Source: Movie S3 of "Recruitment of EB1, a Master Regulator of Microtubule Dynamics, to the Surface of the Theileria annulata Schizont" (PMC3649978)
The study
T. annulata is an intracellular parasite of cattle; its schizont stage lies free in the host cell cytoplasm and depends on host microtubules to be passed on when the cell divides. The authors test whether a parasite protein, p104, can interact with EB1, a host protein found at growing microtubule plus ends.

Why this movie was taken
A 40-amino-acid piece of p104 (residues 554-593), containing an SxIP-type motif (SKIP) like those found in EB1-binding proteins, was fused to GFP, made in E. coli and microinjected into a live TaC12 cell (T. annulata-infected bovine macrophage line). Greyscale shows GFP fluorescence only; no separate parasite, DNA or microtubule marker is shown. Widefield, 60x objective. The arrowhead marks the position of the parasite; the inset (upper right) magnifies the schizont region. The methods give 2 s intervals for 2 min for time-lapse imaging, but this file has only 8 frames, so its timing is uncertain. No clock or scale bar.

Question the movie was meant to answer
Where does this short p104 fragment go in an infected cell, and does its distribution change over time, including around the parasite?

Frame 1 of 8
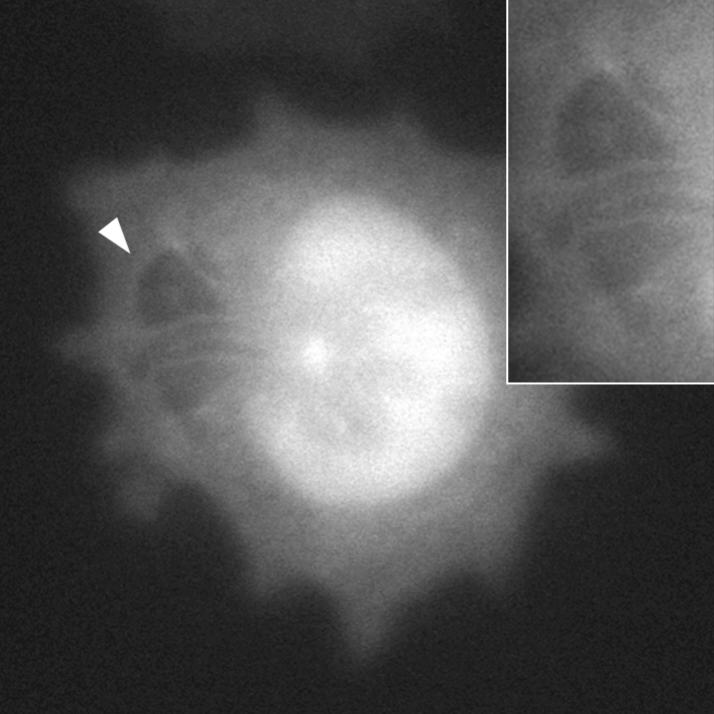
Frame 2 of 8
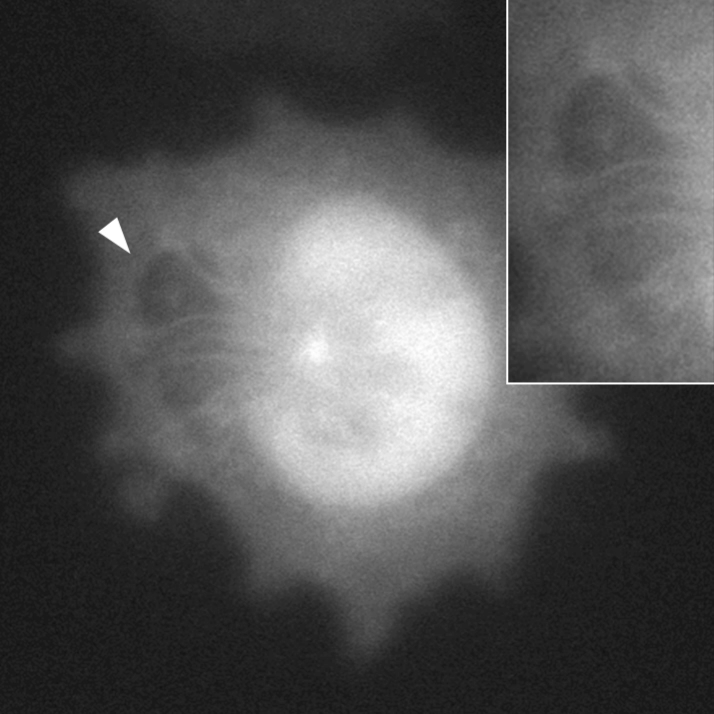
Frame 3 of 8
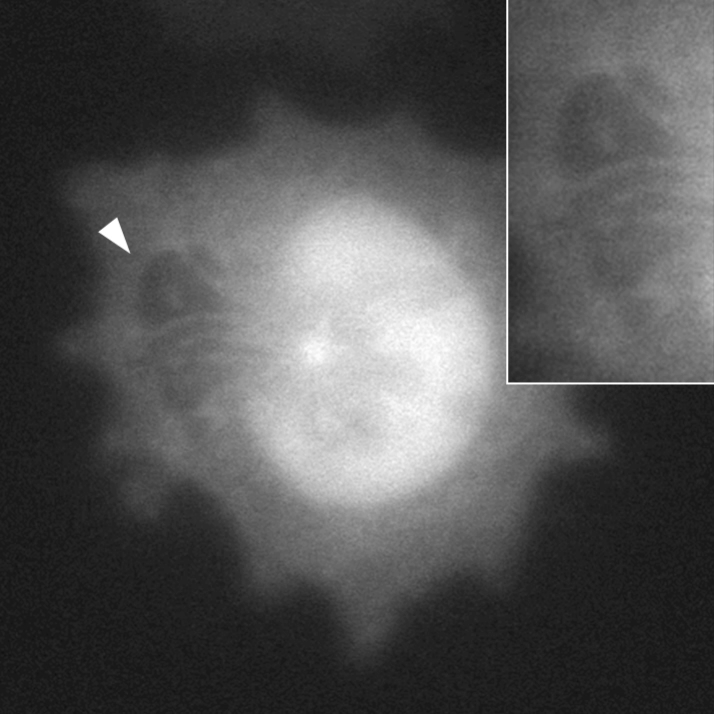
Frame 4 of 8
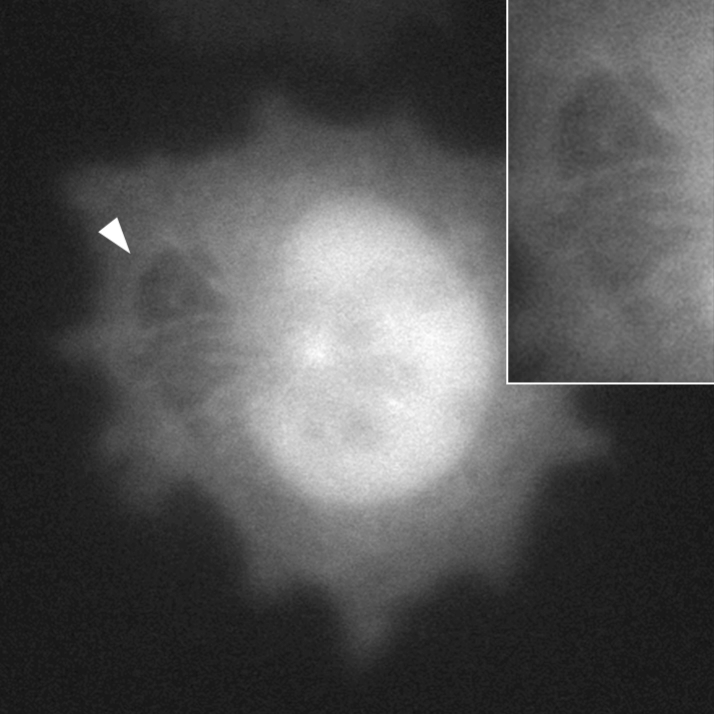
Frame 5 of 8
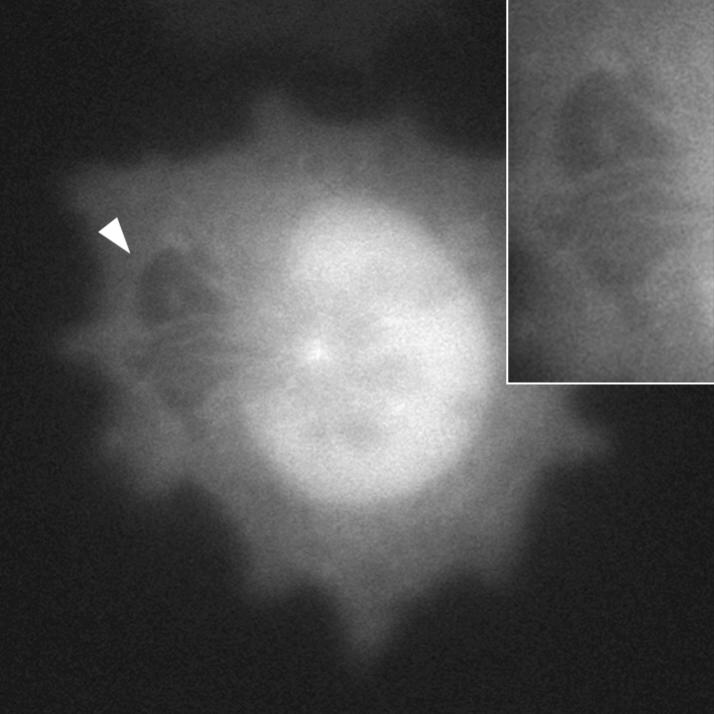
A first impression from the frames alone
The fragment marks long, lasting arcs beside the parasite rather than short advancing comets. Frames: at least three fine, bowed, roughly parallel arcs keep their routes through all eight frames, with only modest brightness changes at frames 4 and 8, and no tip can be followed. Knowledge: a SxIP fragment that only followed EB1 should appear as short comets moving along microtubules. Inference: at the dose injected, the fragment may lie along microtubule sides, either through basic residues next to the SxIP motif or with EB1 on the lattice. Microtubules near the schizont could also be unusually stable. Repeated growth along shared tracks or parasite surface seen edge-on could look the same. How notable the persistence is depends on the uncertain frame interval: it is ordinary over about 14 s and more telling if the file spans minutes.

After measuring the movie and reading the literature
Lasting arcs beside the parasite carry moving patches
In one cell, fine bright arcs beside the parasite stay in place, but on the clearest of three arcs faint patches travel outward from the centrosome, so the arcs fit the paper's own account of parasite-surface label plus growing microtubule tips and do not show that the fragment coats microtubules.

What cannot be tested comes first. This is one cell, eight frames and one colour, so neither microtubules, EB1 nor the parasite surface can be identified on the arcs, and the frame interval is unknown. The fragment is shown in no other movie.

The first reader's observation is half right. All three arcs between and along the dark schizont lobes persist in all eight frames, with steady positions and contrast of about 2-6 %. The cell does not drift and no frame is repeated.

The claim that no tip can be followed does not hold for one of the three arcs. On arc A, after straightening, one patch moves away from the centrosome from frame 3 to 8 and another from frame 5 to 7. Only 1 of 300 random placements elsewhere in the cell has as strong an outward bias, and simulated static arcs do not reach it. Arc C gives weaker support (1 of 300 one-sided, 6 two-sided). Arc B is weak and fails with the finest filter (41 of 300).

Several measurements count against a neat story. Outward bias also appears on paths 40 and 60 pixels away (z 2.0 and 2.6), one off-arc path is biased the other way (z -2.6), and the shift does not grow strictly in proportion with lag. The first and last frame pairs show little. The motion may belong to the whole schizont-side sector and not to the arcs alone; it was not significant in other cytosol.

The standing part does not require the fragment to coat microtubules. Fig. S3 shows EB3-GFP as bowed, nearly parallel lines between schizont fingers, matching the surface stain, and the arcs look much like them. EB1-GFP in Movie S1 shows steady schizont lines and outward comets together. The arcs are dimmer than open cytoplasm to the north-west, although brighter than that to the north and south.

The source paper already says the fragment tracks plus ends along the schizont and decorates its surface. It neither plots nor discusses the arcs, and none of the figures viewed shows the injected cell. A longer p104 piece on microtubule bundles under EB1 overexpression is in Fig. 2D, and stable bundles at the schizont are stated in PMC7002307. What is left as new is a small measurement.

Seen: persistence in 3 of 3 arcs, outward patches clear in 1 of 3. Untested: cause, lattice binding and microtubule stability. A tubulin channel and a SKIP mutant would decide.

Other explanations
1. Fragment along microtubule sides, with or without EB1, as main cause: about 8 %. For: arc A stays above background in all frames at 70 % of points (B 29 %, C 44 %); Fig. 2D shows a longer p104 piece on bundles with overexpressed EB1-GFP. Against: moving patches on A, Fig. S3 resemblance, low contrast. Test needed: tubulin channel, SKIP mutant, FRAP; cannot be run.
2. Surface outline or lobe exclusion alone, moving patches being noise or lobe motion: about 18 %. For: Fig. S3, Fig. 3A-B EB1 on schizont without microtubules, weak B, off-arc positives. Against: arc A, 1 of 300 placements as extreme under all three filters one-sided; static simulation max 0.088.
3. Unusually stable microtubules at the schizont: untested; time base unknown and no tubulin. Stable bundles there are stated in PMC7002307.
4. Drift, bleaching, repeated frames, compression: about 3 %.
Convergence of arcs on the centrosome cannot decide: linear extrapolation gives y 338, 354, 370 around 353, quadratic about 380 for all.

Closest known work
PMC3649978 (source, opened): nearest; same movie, states plus-end tracking along and decoration of the schizont surface. Left as new: only the measurement that arcs persist in 3 of 3 and carry outward patches clearly on 1 of 3. PMC6033098 (opened, passages): TaMISHIP tracks plus ends through a SKIP motif in uninfected macrophages; states plus ends touch the parasite transiently. PMC5566832 (opened, passages): CLASP1 on the schizont independent of microtubules, CLASP2 along microtubules. PMC7002307 (opened, passages): states the parasite induces stable microtubule bundles at its surface. PMC2946958 (opened, passages; abstract in search): schizont associates with host microtubules. PMC12695022 (opened, passages): monomeric SxIP peptides rarely label comets, a dimer does; relevant to faint comets.

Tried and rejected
Drift, duplicate frames, bleaching. Static arcs plus noise as source of motion. Outward motion elsewhere: N cytosol p 0.17, S 0.10, nucleus 0.23, so tracking away from the schizont is not demonstrated. My first Movie S1 control in a check used a centre 17 px off the centrosome; repeated at the right place in a check, still positive (0.107, 0.055). Arc convergence not relied on. Brightness argument is limited: arcs are dimmer than NW but brighter than N and S cytoplasm.

